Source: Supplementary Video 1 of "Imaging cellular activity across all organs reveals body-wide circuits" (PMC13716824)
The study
The authors built WHOLISTIC, a method to film calcium signals in cells of nearly all tissues of a living transparent vertebrate at once, and to compare activity within and between organs.

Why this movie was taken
It is a basic example of the raw recordings. A 7-day-old zebrafish larva, Tg(ubi:tTA; TRE:GCaMP7f), carries the calcium sensor GCaMP7f in almost all cells (brighter when calcium rises; baseline brightness also varies with sensor level and tissue). Larvae were mounted on their side in agarose; no stimulus is mentioned. One channel, shown in false colour; spinning-disk confocal, 20x 0.75 NA, sagittal view, head to the left (inset box marks the field). Data are raw, so tissue movement is not corrected. Opening labels: brain, ear, gills, operculum (left); muscle, kidney, sympathetic nervous system, gall bladder, endocrine pancreas (centre); spinal cord, notochord, aorta, swim bladder, gut, skin (right). Sped up about 50x; exact frame interval not given. Scale bar 50 µm.

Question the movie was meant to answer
Which tissues, if any, change in calcium signal over time, where, and with what time course?

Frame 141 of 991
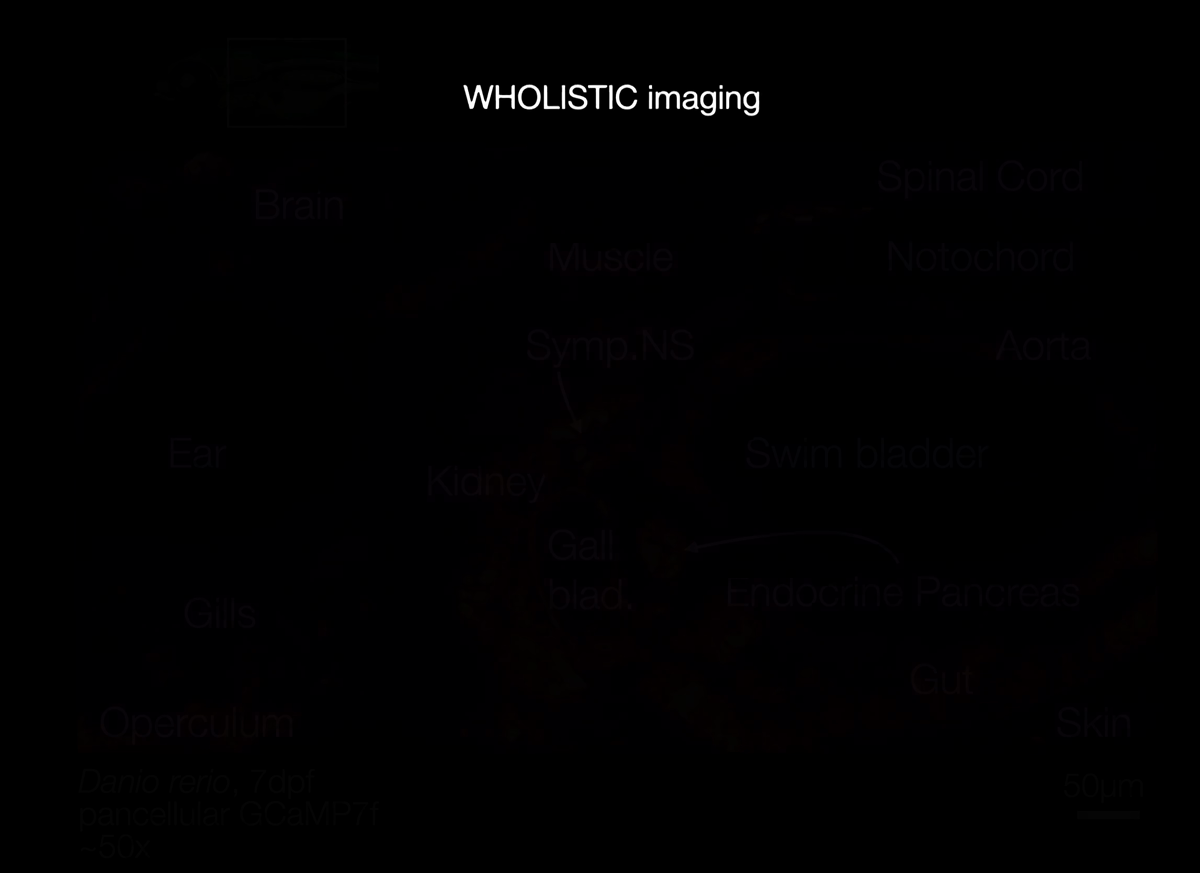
A living 7-day-old zebrafish larva has working organs packed close together: brain and spinal cord, trunk muscle, sympathetic neurons, kidney, gut and a pancreatic islet. Nearly all their cells use calcium as an internal signal, but for different jobs. In neurons it enters during firing and triggers transmitter release; in muscle it drives contraction; in islet cells it triggers hormone secretion. In the gut, it couples enteric neurons and pacemaker cells to smooth muscle, and epithelia use slower calcium signals too. GCaMP7f brightens when it binds calcium, so the recording can ask which tissues change spontaneously, for how long, and whether organs change together.

At this moment the sensor signal is patchy. It is strongest in the gut wall and tissue around the gall bladder, in the compact islet, in a small cluster of cells at the sympathetic label, and along the operculum. Most of the brain and trunk muscle is faint, apart from scattered bright spots and a short bright strip near the spinal cord. The fluid- or gas-filled ear, gall bladder and swim bladder are dark because their lumens hold few or no cells.

The movie is still fading in, and baseline reflects sensor level as well as calcium, so bright tissues cannot yet be called active.

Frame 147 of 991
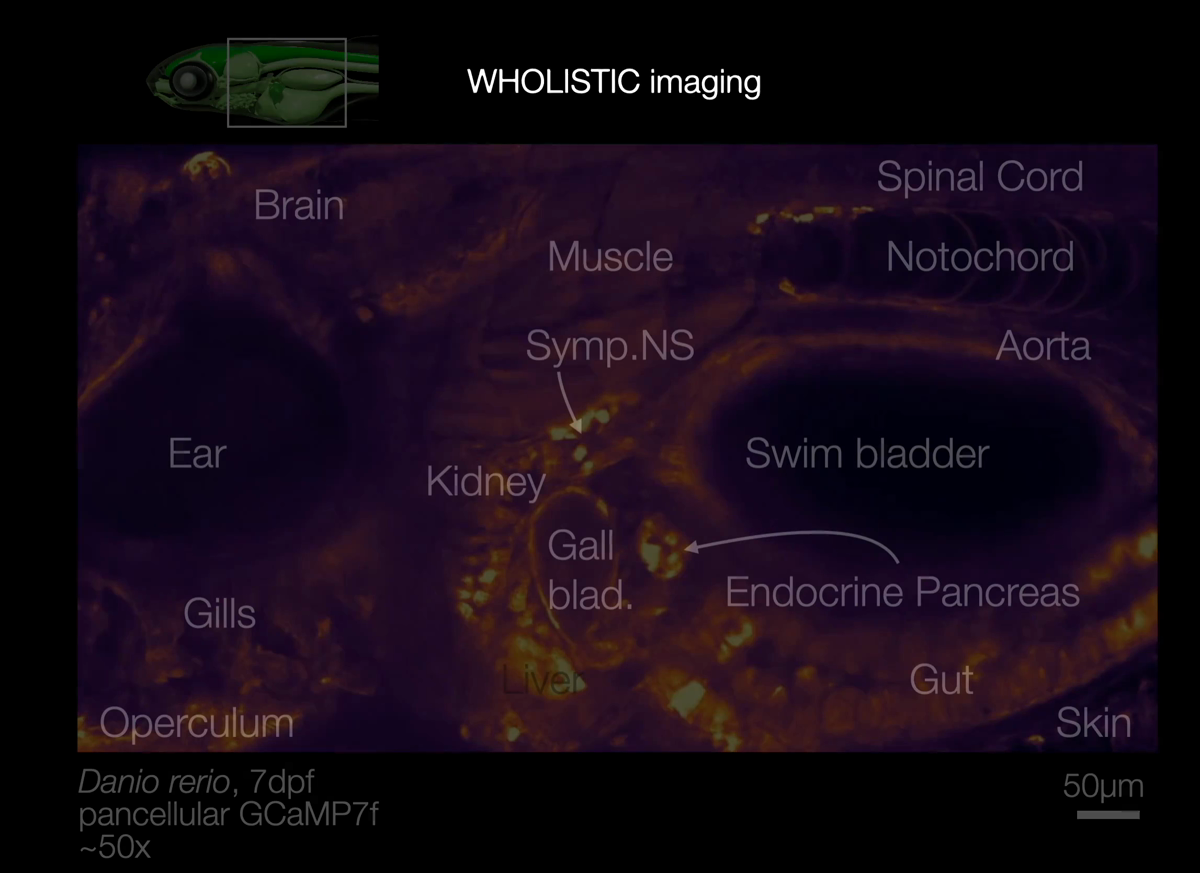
No organ can be said to have changed its calcium here: the whole field brightens together as the movie fades in. What emerges is how unevenly cells within one organ signal or carry sensor. In the islet, very bright cells sit beside dim ones. Beta cells differ in resting calcium and excitability in other work, but patchy expression of the TRE-driven sensor could look the same; only changes over time will separate them. The sympathetic cluster likewise resolves into a few bright, separate cell bodies.

The tissue below the gall bladder is now labelled liver, so part of the bright tissue I described around it is probably hepatic. The gall bladder is outlined by a thin epithelium around its bile-filled lumen. In the notochord, thin curved outlines fit large vacuolated cells, whose fluid vacuoles leave little cytoplasm for GCaMP7f. The bright strip lies where spinal cord meets notochord, possibly ventral cord cells, though their identity is uncertain.

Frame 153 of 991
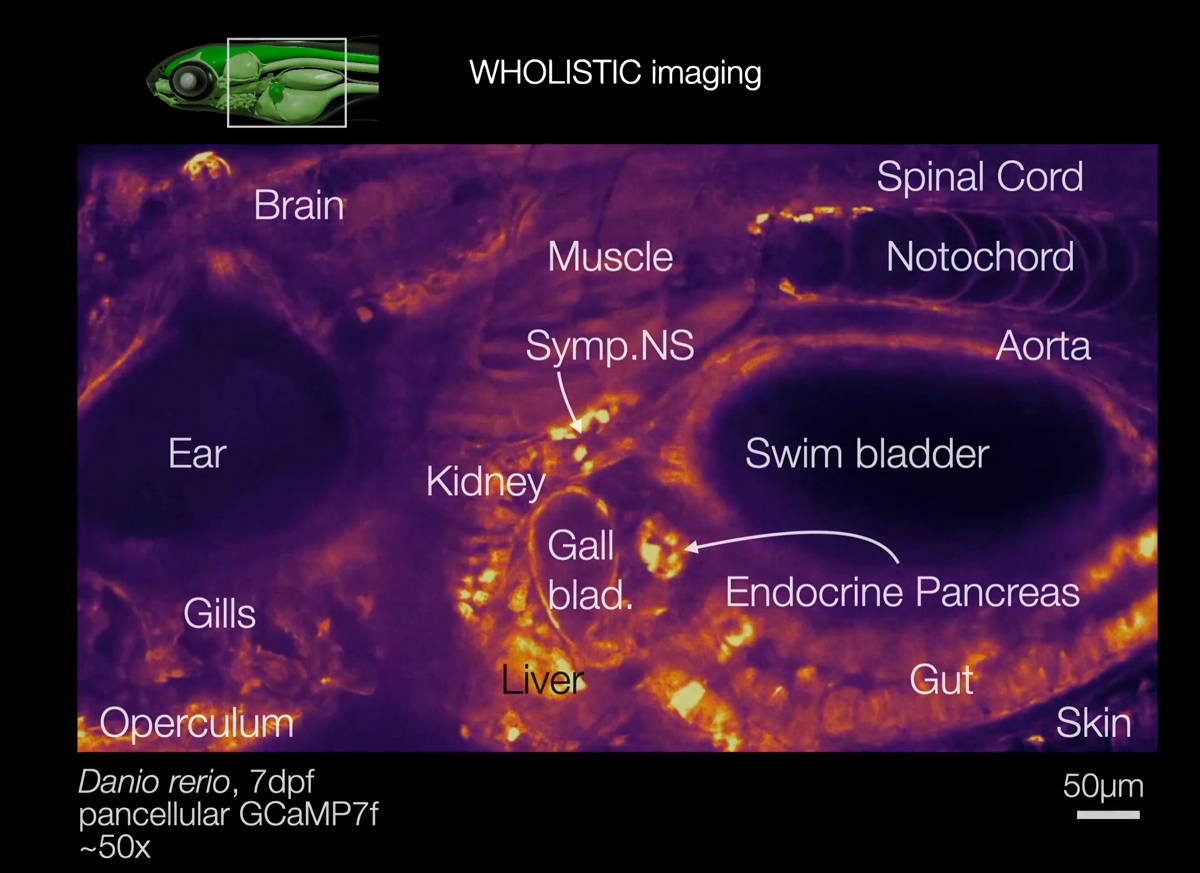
No organ shows a separate calcium rise; the fade-in is nearly complete, and islet, sympathetic, liver and gut cells keep the same relative pattern throughout. This is no proof of rest: at about 50x these few frames could span several seconds, yet neither gut nor muscle shifts, so the opening is probably a held image.

Near full display, brain and trunk muscle that I called faint prove to carry a low, continuous signal, so they express sensor and a later rise there could be detected. Muscle fibres run as parallel bands between oblique segment boundaries. Their low signal fits relaxed muscle, which keeps calcium in the sarcoplasmic reticulum until excited. Gut epithelial cells line up side by side along the wall, with a few much brighter neighbours. Those could be enteroendocrine cells, cells with raised calcium or simply high expressers; this baseline cannot distinguish them.

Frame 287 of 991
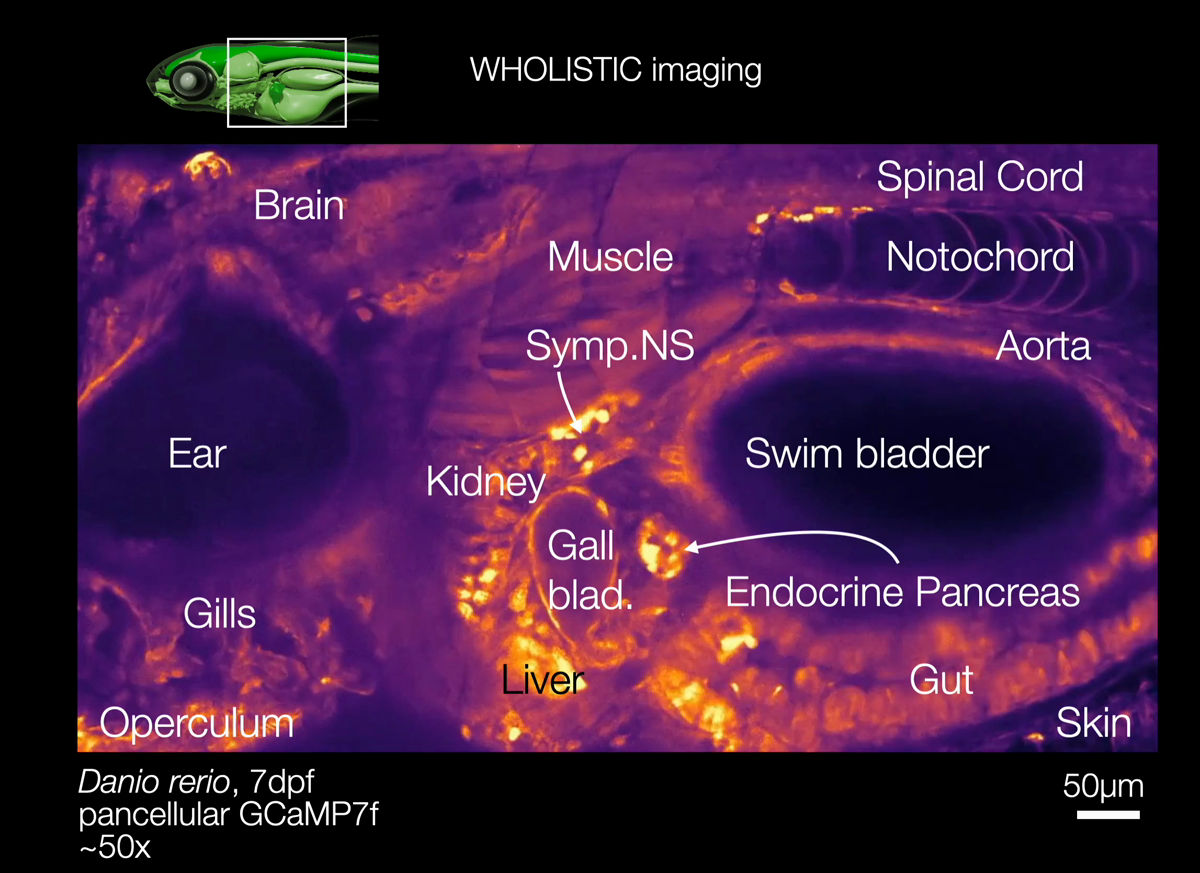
The gut shows the first large change: its wall shifts and its sensor signal redistributes, while the islet, sympathetic cells, notochord and swim bladder keep their places and nearly the same pattern. The whole larva therefore did not move or lose focus. Both walls of the posterior gut in view dim, the very bright patch in the anterior gut shrinks, and nearby epithelial cells change outline. This fits gut motility, which in other larval zebrafish work involves enteric neurons, smooth muscle and probably pacemaker cells (PMC8821699).

The dimming could be calcium falling in epithelial cells after an earlier rise, or bright cells sliding out of the optical section. In uncorrected data both probably contribute, and one step gives no wave direction.

At the same step, dorsal trunk muscle, brain and spinal cord brighten faintly, by roughly 5–25% of their displayed signal. This could be a weak muscle bout whose light spreads into neighbouring tissue, or real neural activity; one step cannot tell. The image was still held until shortly before this change, so earlier stillness says nothing about rest.

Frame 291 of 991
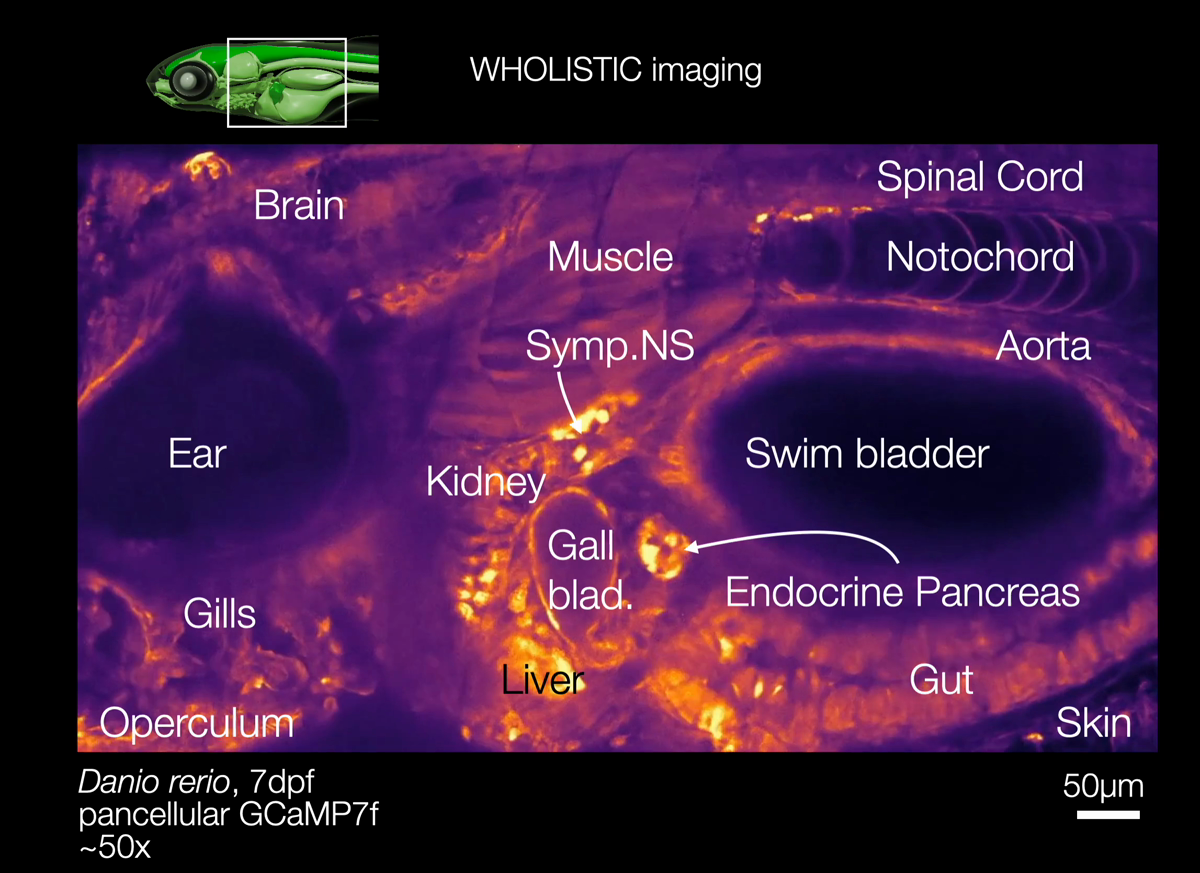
The gut wall is still rearranging, but gill and opercular tissue now changes too. Along the gut, a hazy bright patch in the wall nearest the swim bladder fades, the very bright anterior patch breaks into smaller spots, and the columnar outlines of the epithelial cells become clearer. A pure calcium fall would dim cells without redrawing their borders, so at least part of this is probably tissue moving through the optical section.

The gill filaments also sharpen and change outline, while a darker gap opens between operculum and liver. Opercular or pharyngeal movement could do this, since larvae of this age can ventilate their gills, though a single step shows no rhythm.

The faint brightening of dorsal muscle, brain and spinal cord mostly subsides, as it would after a brief weak bout, and a bright spot under the anterior notochord dims. Muscle boundaries change slightly too, so a small shift in depth may reach beyond the gut, weakening my earlier reading of gut motility alone. The islet and sympathetic cells keep nearly the same pattern and show no clear calcium transient.

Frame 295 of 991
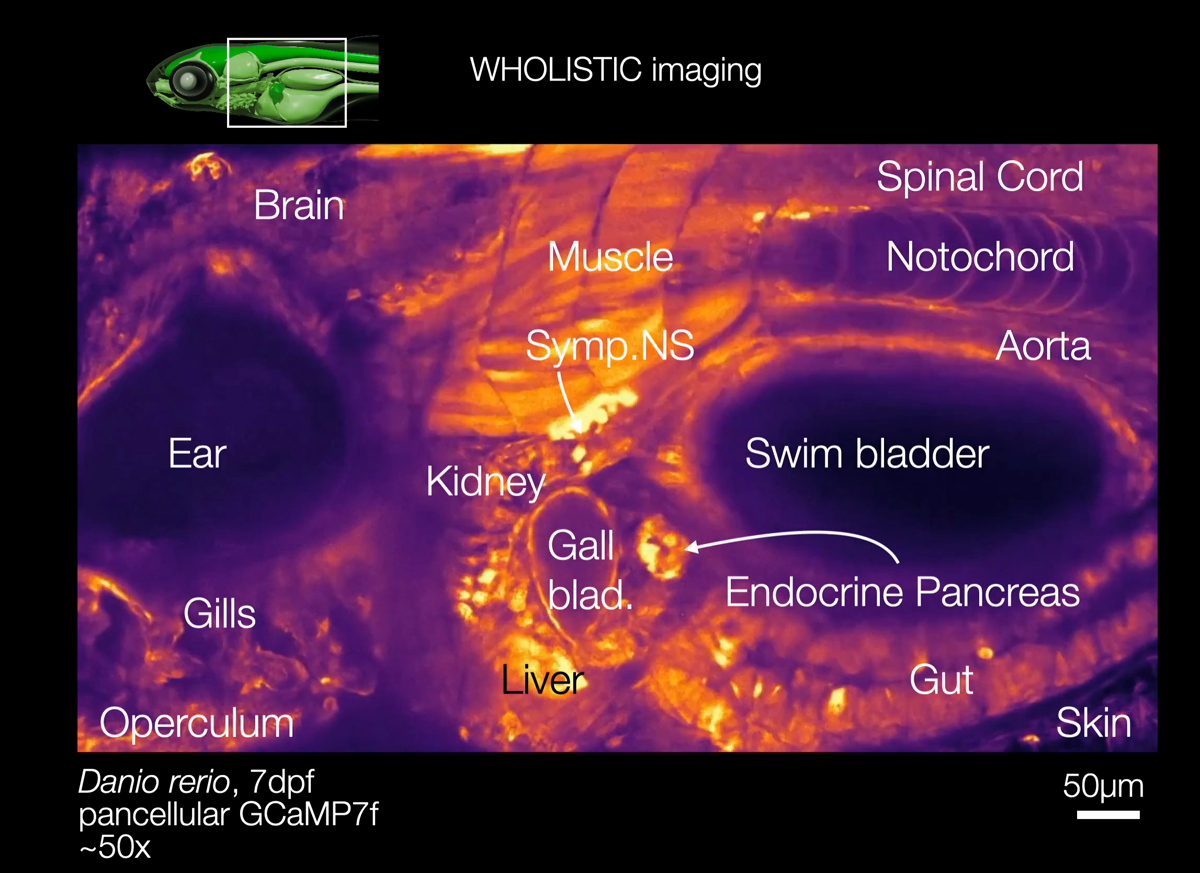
Trunk muscle and sympathetic neurons produce the first clear calcium rise of the movie, and they do so within the same few frames. Fibres across several neighbouring segments brighten strongly, while the segment boundaries stay almost in place, so this is not tissue sliding into focus. The larva probably attempted to swim against the agarose: motor neurons excite the fibres, which release calcium from the sarcoplasmic reticulum to drive contraction. The rise is uneven from fibre to fibre, which could reflect recruitment, fibre type or sensor level.

The row of sympathetic cell bodies bordering the muscle becomes almost uniformly bright, including cells that were dimmer at its tail end, while the bright cells just below change little. These neurons probably fired as part of an arousal state that accompanies movement, although haze from adjacent muscle may add some signal. Their order cannot be resolved.

The islet and most of the liver show no comparable rise, so the change is organ-specific. The notochord's weak brightening could be scattered muscle light.

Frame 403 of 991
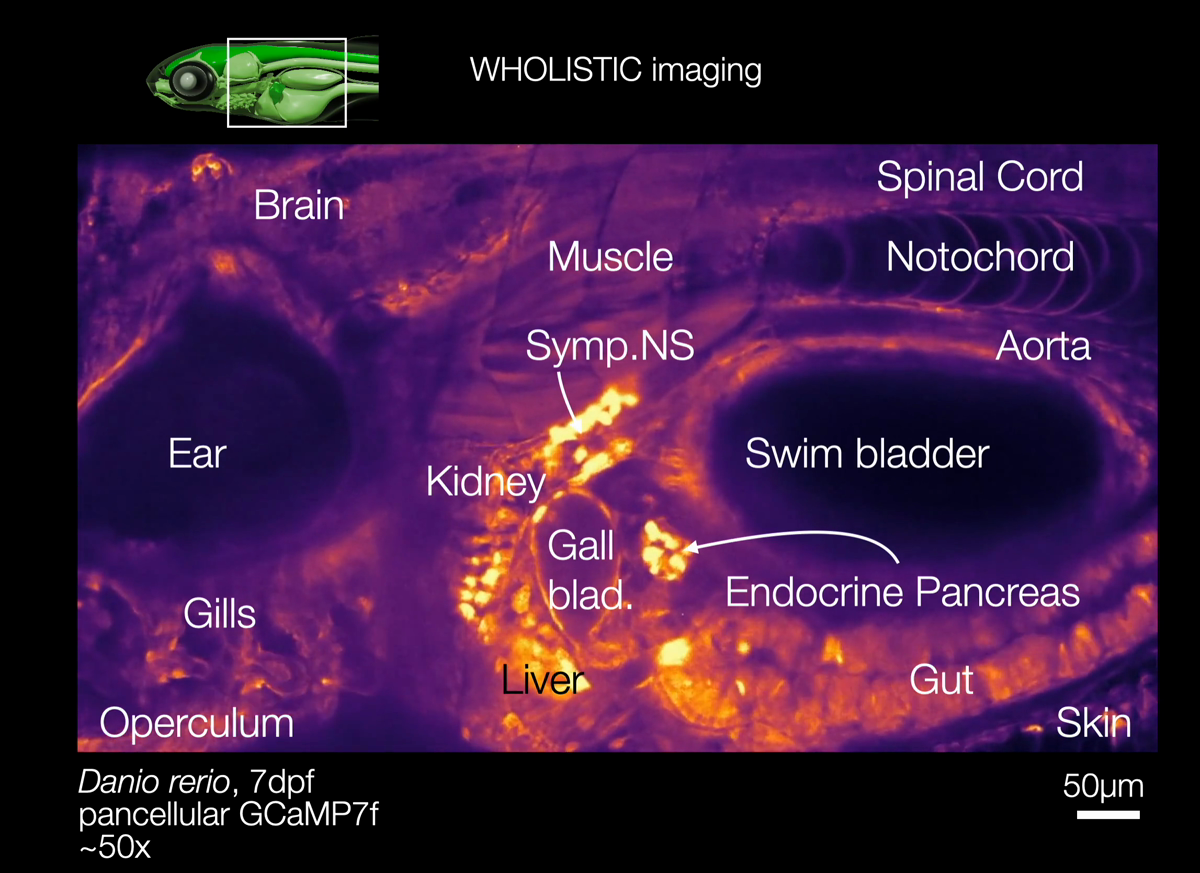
Muscle and sympathetic cells, which rose together, now separate in time: fibres return quickly to low calcium, as when SERCA pumps refill the sarcoplasmic reticulum after brief contraction, while the sympathetic row stays bright throughout. Muscle haze therefore cannot explain its signal. A second group just below, which I said changed little, brightens soon afterwards and persists; these may be more sympathetic neurons or chromaffin cells beside the kidney. Continued firing or slow calcium clearance could sustain both, probably outlasting the movement as prolonged arousal.

The islet follows another course: its bright cells first become fewer, then several brighten strongly by the end. In other work, adrenaline reversibly silences mouse beta cells and stimulates alpha cells (PMC9640998), but cell identity and any causal link are unknown here. The bright cells at the spinal cord–notochord border fade to baseline.

The gut epithelium flares locally. Small stretches of the posterior gut brighten several times, usually in both facing walls and for only one or two recorded images, while anterior patches come and go. Muscle is quiet after its burst, so epithelial calcium rises are likely, with motility contributing. Spots along the gall bladder epithelium also brighten transiently.

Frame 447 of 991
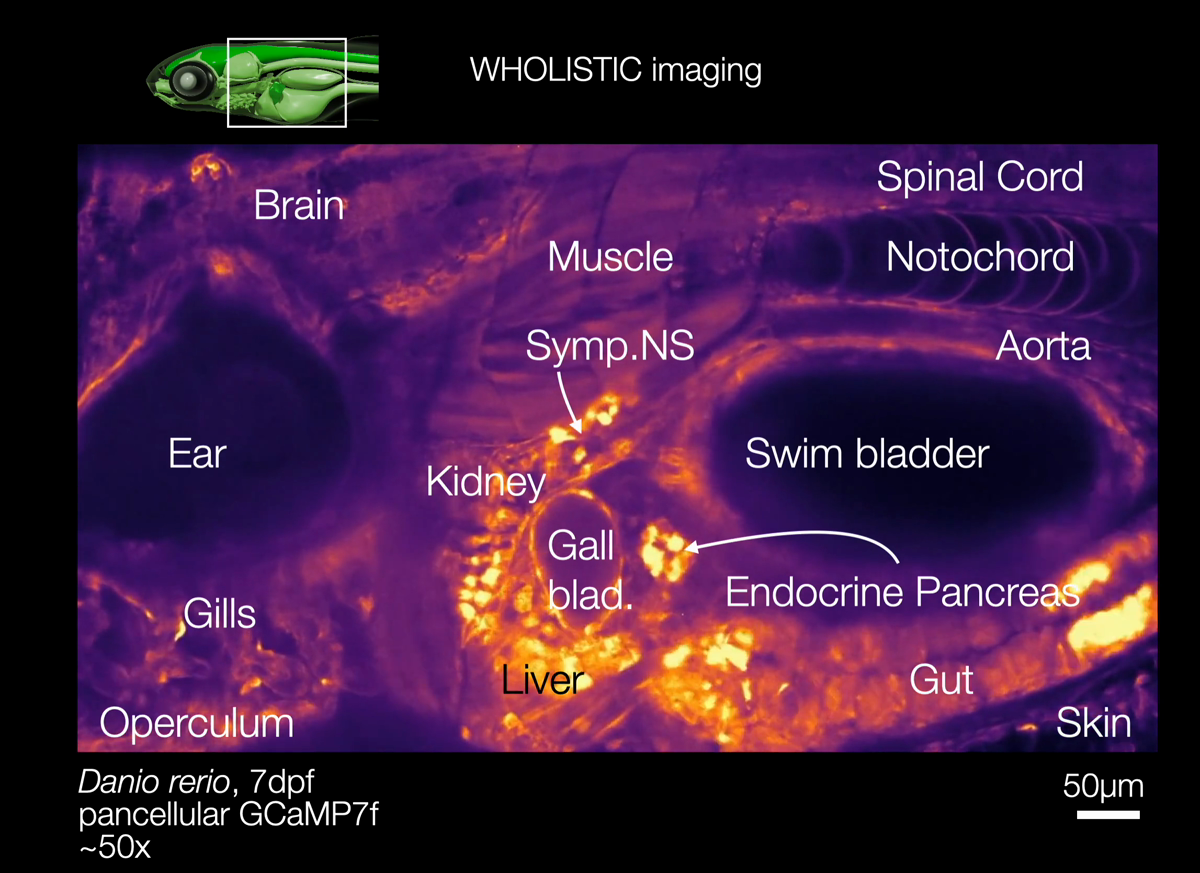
The gut epithelium now produces strong, local calcium rises while the arousal-linked signal in the sympathetic cells fades. A block of neighbouring anterior gut cells flares, partly subsides, flares more widely, then breaks into smaller spots. Next, both walls of the posterior gut light up abruptly at the same level, while the cells between the two sites hardly change or move. Sliding tissue would not easily do this, so calcium probably does rise, which strengthens the epithelial reading of the earlier posterior flare. Calcium release spreading between coupled cells, or shared enteric or luminal input, could recruit such blocks; no travelling wave is visible.

The sympathetic row dims gradually into separate bright cells, and the group below falls further. With muscle still quiet, this fits firing that winds down long after the movement. The islet stays bright, so its activity outlasts theirs, though this does not show that one drives the other. Gill filaments change outline, probably by moving.

